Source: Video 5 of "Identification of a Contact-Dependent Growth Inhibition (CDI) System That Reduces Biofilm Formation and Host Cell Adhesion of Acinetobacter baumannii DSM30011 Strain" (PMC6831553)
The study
CDI systems deliver the C-terminal domain of a large CdiA protein (CdiA-CT) into neighbouring bacteria; a partner protein, CdiI, is the matching immunity protein. The authors produce CdiA-CT domains from A. baumannii inside E. coli and follow the cells by live microscopy.

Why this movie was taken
CdiA1-CT has no recognised conserved domain, so its activity was unknown. E. coli MG1655 carries hupA fused to mCherry at its own locus; HU binds DNA non-specifically, so red shows the chromosome (nucleoid). CdiA1-CT is induced with arabinose, here without CdiI1. Red fluorescence is overlaid on a grey image of the cells. Cells grow in a microfluidic chamber at 37 °C, one frame every 10 min; the printed clock runs from 0 to 190 min. Scale bar 5 µm. Unsure: the identity rests on file number and red marker; a companion movie with CdiI1 uses the same marker.

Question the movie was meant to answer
What happens to nucleoid organisation, cell shape, growth and division over time after CdiA1-CT induction?

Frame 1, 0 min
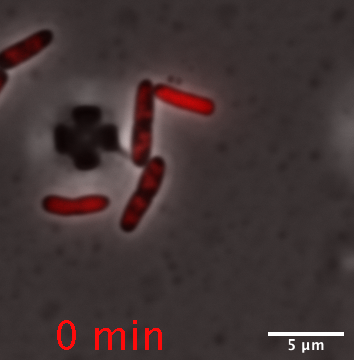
These are E. coli rods whose chromosome is reported by HU-mCherry, a small protein that coats DNA without much sequence preference, so the marker normally shows where the folded nucleoid lies. In a growing cell, replication and segregation separate sister nucleoids, and the FtsZ division machinery then assembles in the DNA-poor gap between them. Arabinose-driven CdiA1-CT, with no CdiI1 to neutralise it, asks which part of this cycle the toxin hits. If it damages or degrades DNA, HU should lose its pattern and division should stall; if it attacks the envelope or translation, growth should fail first.

At the start, the population is already mixed. The two longer central cells, about 5.4 and 5.7 µm, hold HU in separate lobes with a darker gap near midcell and HU-poor poles, as expected for cells with segregating nucleoids before division; neither has a deep constriction. A cell near the field's edge also has a patchy nucleoid. Two others, about 4 µm long, are filled almost evenly by HU, and one is much brighter. HU no longer outlines a compact nucleoid in them, but the cause is open: degraded DNA after leaky toxin expression, death before the movie, unusually high HU-mCherry, or growth arrest, since E. coli halted by the stringent response also has decondensed nucleoids (PMC2586660).

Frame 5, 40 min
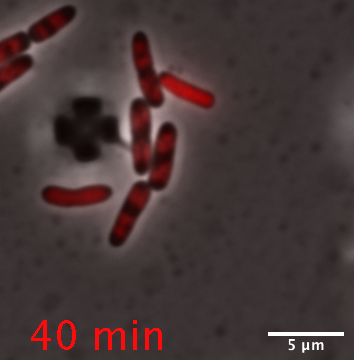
The cells with patterned nucleoids are still running a full cell cycle, so CdiA1-CT has not yet blocked replication, segregation or division to a visible degree. Both long central cells have split by 10 min, and their four daughters, about 3.4 µm in the upper pair, elongate to about 4.4–5 µm by 40 min. The edge cell also grows and divides by the end. The unchanged 30 min view looks like a repeat of 20 min, so it is not evidence of a growth pause.

HU-mCherry again forms separate lobes flanking a darker midcell in the daughters, which indicates that sister nucleoids are being resolved for another round. The toxin probably needs time to accumulate after induction, or its damage is still being repaired.

The two evenly filled cells neither divide nor clearly lengthen, and their HU stays unpatterned. They were therefore probably arrested or dead from the start, and say little about the toxin's timing.

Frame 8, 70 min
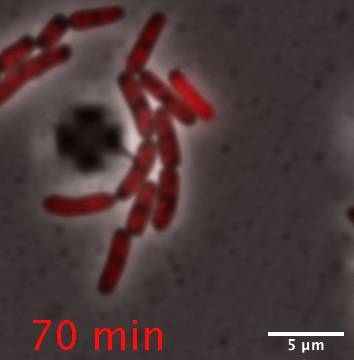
The visible central lineages complete another division, so CdiA1-CT still has not stopped growth, chromosome segregation or cytokinesis. The upper two cells have divided by 50 min, the lowest by 60 min and the last by 70 min, turning four cells into eight. From 0 to 70 min their summed length has doubled about every 43 min, so biosynthesis keeps pace with division.

Some divisions are irregular. The last cell reaches about 6.5 µm before splitting, although its sister nucleoids are already well apart. In the edge group, one cell divides unequally, into daughters of roughly 2.6 and 3.6 µm, and a neighbour is at least 5.7 µm without a visible constriction. Early DNA damage could delay a septum through SOS, but so few cases fit ordinary variation as well.

By 70 min HU-mCherry seems to spread more evenly, with shallower gaps between lobes. The whole field is losing focus at this time, so this does not show that nucleoids are loosening.

The two arrested cells keep their length, and both lose a little HU signal, through bleaching, leakage or the same focus loss.

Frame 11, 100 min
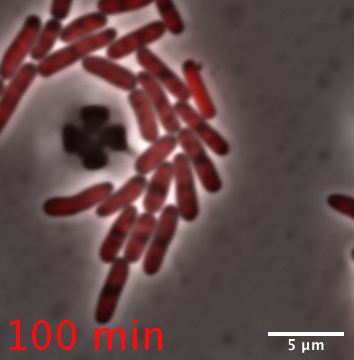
CdiA1-CT still has not stopped the cell cycle: the eight central cells have become sixteen, with the first splits by 80 min and all complete by 90 min. Successive divisions come roughly 20–40 min apart, so replication, translation and wall synthesis must all still be working well, and the toxin is probably below its effective dose or its damage is being tolerated.

The irregular divisions seen at 70 min have not become a division block, since the new cells are ordinary rods, now about 3.2–4.8 µm. With focus restored, many cells, especially in the lower part of the cluster, show a sharp HU-poor midcell band between sister nucleoids, so the smooth look at 70 min was largely optical. Relatives nevertheless differ. Two short sister cells facing the cluster's inner space are filled almost evenly by HU, and a few others show only shallow gaps, which could be early nucleoid loosening or unsegregated chromosomes soon after birth.

The two arrested cells still do not grow, and dividing neighbours push them aside. The brighter one loses more HU signal and carries a small dark body beside a now HU-poor pole. That could be an envelope bleb, or debris stuck to the cell, since similar specks lay beside it from the start.

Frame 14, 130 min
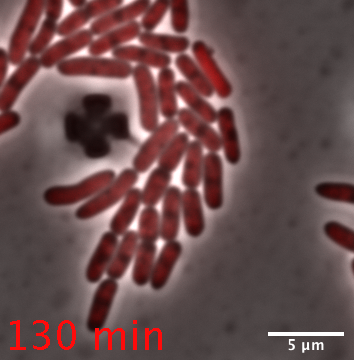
One family of cells is now slowing while most of the population keeps to the division schedule. Cells with clear HU-poor midcell bands at 100 min have divided, mostly into rods of about 3–3.5 µm, so segregation and cytokinesis still work there.

Four cells along the inner edge of the cluster do not divide. They are all granddaughters of a single cell, the lower daughter of the upper starting cell, which had grown and divided normally until about 90 min. In 30 min they lengthen from roughly 3.2–4.0 to 3.9–4.8 µm, together only about 23%, whereas two families at the cluster's tip gain about 55–60% and divide. Their HU-mCherry stays almost even. At 100 min I allowed that such cells might just be newborn; their persistence weakens that reading.

Their walls still expand, but sister nucleoids do not visibly resolve. DNA damage or loosened chromosomes could delay the septum, yet slower elongation points to something wider than a pure division block. Their kinship suggests an inherited difference, such as earlier toxin expression, since arabinose induction can be unevenly timed between cells at low inducer levels (PMC3935871). They also share the crowded border of the inner space, so local conditions could explain it equally well.

The two arrested cells remain undivided, and the brighter one keeps the small body at its pole.

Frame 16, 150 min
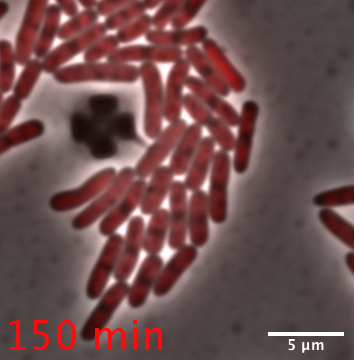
The slow family still lags, and CdiA1-CT has not stopped the cycle in most cells. Patterned cells near the tip and outer side of the cluster lengthen from about 3.2–3.7 to 4.3–4.8 µm, roughly 30–40% in 20 min, so biosynthesis and wall growth continue. Many now show HU-poor midcell bands between resolving sister nucleoids. One cell in the central cluster and several in the upper group finish dividing by 150 min; the others are probably mid-cycle.

The four related inner-edge cells still do not divide. All four lengthen, by roughly 10–20%, to about 4.7–5.5 µm, so their length would double only about every 95–100 min. Their persistence makes ordinary lag less likely. The longest now shows a HU-poor dip near midcell, so its sister nucleoids are beginning to resolve; the other three remain nearly even. Active SOS normally blocks septation while elongation continues, so weak growth suggests a broader effect than a checkpoint, although crowding or toxin effects outside DNA could contribute. Even HU alone cannot distinguish degraded DNA from decondensed chromosomes.

The bent cell lying beside this family is a different case: it is the dimmer evenly filled cell present from the start, and like the brightest cell it neither grows nor divides.

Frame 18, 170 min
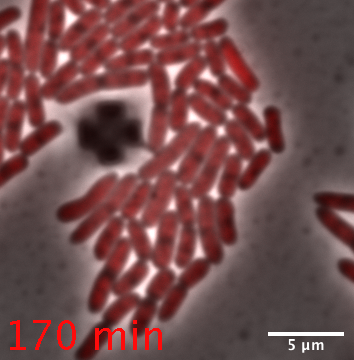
Division is still winning in most lineages, so CdiA1-CT has not imposed a general block even at 170 min. The outer-rim cell and its neighbour split by 160 min, and most cells near the tip divide or constrict by 170 min. The outer-rim daughters are born at only about 2.5 µm and reach about 3 µm in 10 min. HU-mCherry gaps had already marked resolved sister nucleoids, so segregation and septum formation remain coupled.

The slow family is now reaching division late rather than staying blocked. Its longest member, bordering the inner space, reaches about 6 µm with a sharp HU-poor midcell band. A sister has a midcell notch and a matching band at about 5.7–6 µm. The cell beside the bent one, also about 6 µm, shows only a shallow midcell dip, and the fourth, about 5.2 µm, keeps nearly even HU. Nucleoid resolution therefore returns before or together with the septum.

Repairable breaks can delay both sister-nucleoid separation and division, but in E. coli they did so with a negligible effect on growth rate (PMC6959608), so the slow elongation here needs another contribution, such as a low toxin dose or crowding. HU contrast is shallow in the packed interior, so chromosome loosening cannot be separated from out-of-focus haze there. The bright and bent cells remain arrested.

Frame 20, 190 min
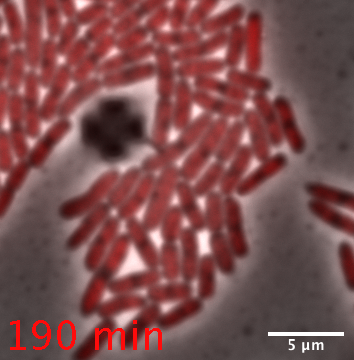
The population ends the movie still growing and dividing, so CdiA1-CT produces no general block within 190 min. The outermost right-hand rods lengthen from about 3 to 3.8 µm in 20 min and form HU-poor midcell bands, evidence that sister nucleoids are separating. Several septa also finish elsewhere, including at least two in the lower cluster.

The slow family leaves its delay. The long cell bordering the inner space separates into two, its notched sister and the cell beside the bent one also appear split, and the fourth, nearly even until 180 min, now has a HU-poor band near midcell at about 5.8 µm. They have taken roughly 80–100 min over a cycle that relatives complete in about 20–40 min, and divide at about 5.5–6.5 µm. This is delayed growth and division followed by recovery, not permanent arrest. One broad cell in the edge group, nearly even in HU since 100 min, still shows no septum in the part within the field.

The bent and brightest cells remain arrested, passively pushed and turned by growing neighbours. Without general nucleoid loss or filamentation, effective toxin was probably low, uneven or tolerated. Cells protected by CdiI1 could also grow this way, and the movie alone cannot establish a DNA target.

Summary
E. coli copies and separates its chromosome while the rod elongates, and the septum then forms in the DNA-poor gap between sister nucleoids. HU-mCherry lets that sequence be followed. At 0 min, two central cells hold HU in lobes, and two others are filled evenly. The patterned cells keep cycling: two become four by 10 min, eight by 70 min and sixteen by 90 min, with summed length doubling about every 43 min up to 70 min. Division, growth and HU-poor midcell bands continue to 190 min, by when the cluster is packed with ordinary short rods.

One family departs from this. Four granddaughters of a single cell, lying along the inner edge, keep almost even HU and lengthen only about 23% from 100 to 130 min, when two tip families gain about 55–60%. From 150 min they regain HU-poor midcell bands one after another, and by 190 min three separate or appear split and the fourth has a band. The two cells evenly filled at 0 min, the bright one and the bent one, never divide.

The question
The movie answers partly. Most cells keep growing, separating nucleoids and dividing as rods (70, 130, 150 and 190 min), without general nucleoid loss, filamentation or lysis. The supplement lists this movie as CdiA1-CT alone. In the companion with CdiI1, early growth is similar, with length doubling about every 40 min, and the cells I sampled at 100 min all keep visible HU lobes. The CdiA2-CT movie shows what the same marker reports in a strong response: long filaments with smooth or clumped HU. CdiA1-CT here produces at most a transient, uneven delay. One field each, and different display brightness, limit the comparison, and the movie does not show a DNA target. The even HU at 60–90 min is mostly focus loss. Repeated fields, an uninduced control and a toxin blot would settle this.

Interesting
First, the slow family shares an ancestor that behaved normally until about 90 min. An inherited early rise in toxin would fit, since arabinose switching can be unevenly timed (PMC3935871), but the cells also share a crowded border. In the RecA-GFP companion without CdiI1, many cells likewise lengthen with few divisions between 60 and 120 min. RecA-GFP foci appear with and without CdiI1, so foci alone do not decide it. Confidence is high in the delay, low in its cause; tagged toxin tracked by lineage would test it.

Second, the family slows in elongation as well as division. Repairable double-strand breaks delay nucleoid separation and division with negligible effect on growth rate (PMC6959608), so a pure repair checkpoint is not enough. Confidence is moderate; an SOS reporter and a catalytically inactive toxin would help.

Third, the two non-dividers both lose roughly a quarter to a third of their HU signal by 100 min without dividing to dilute it, and then hold nearly steady. Bleaching or slow leakage would fit both. They precede any visible response, so they cannot establish toxin damage; propidium iodide and imaging before induction would show whether they were dead.

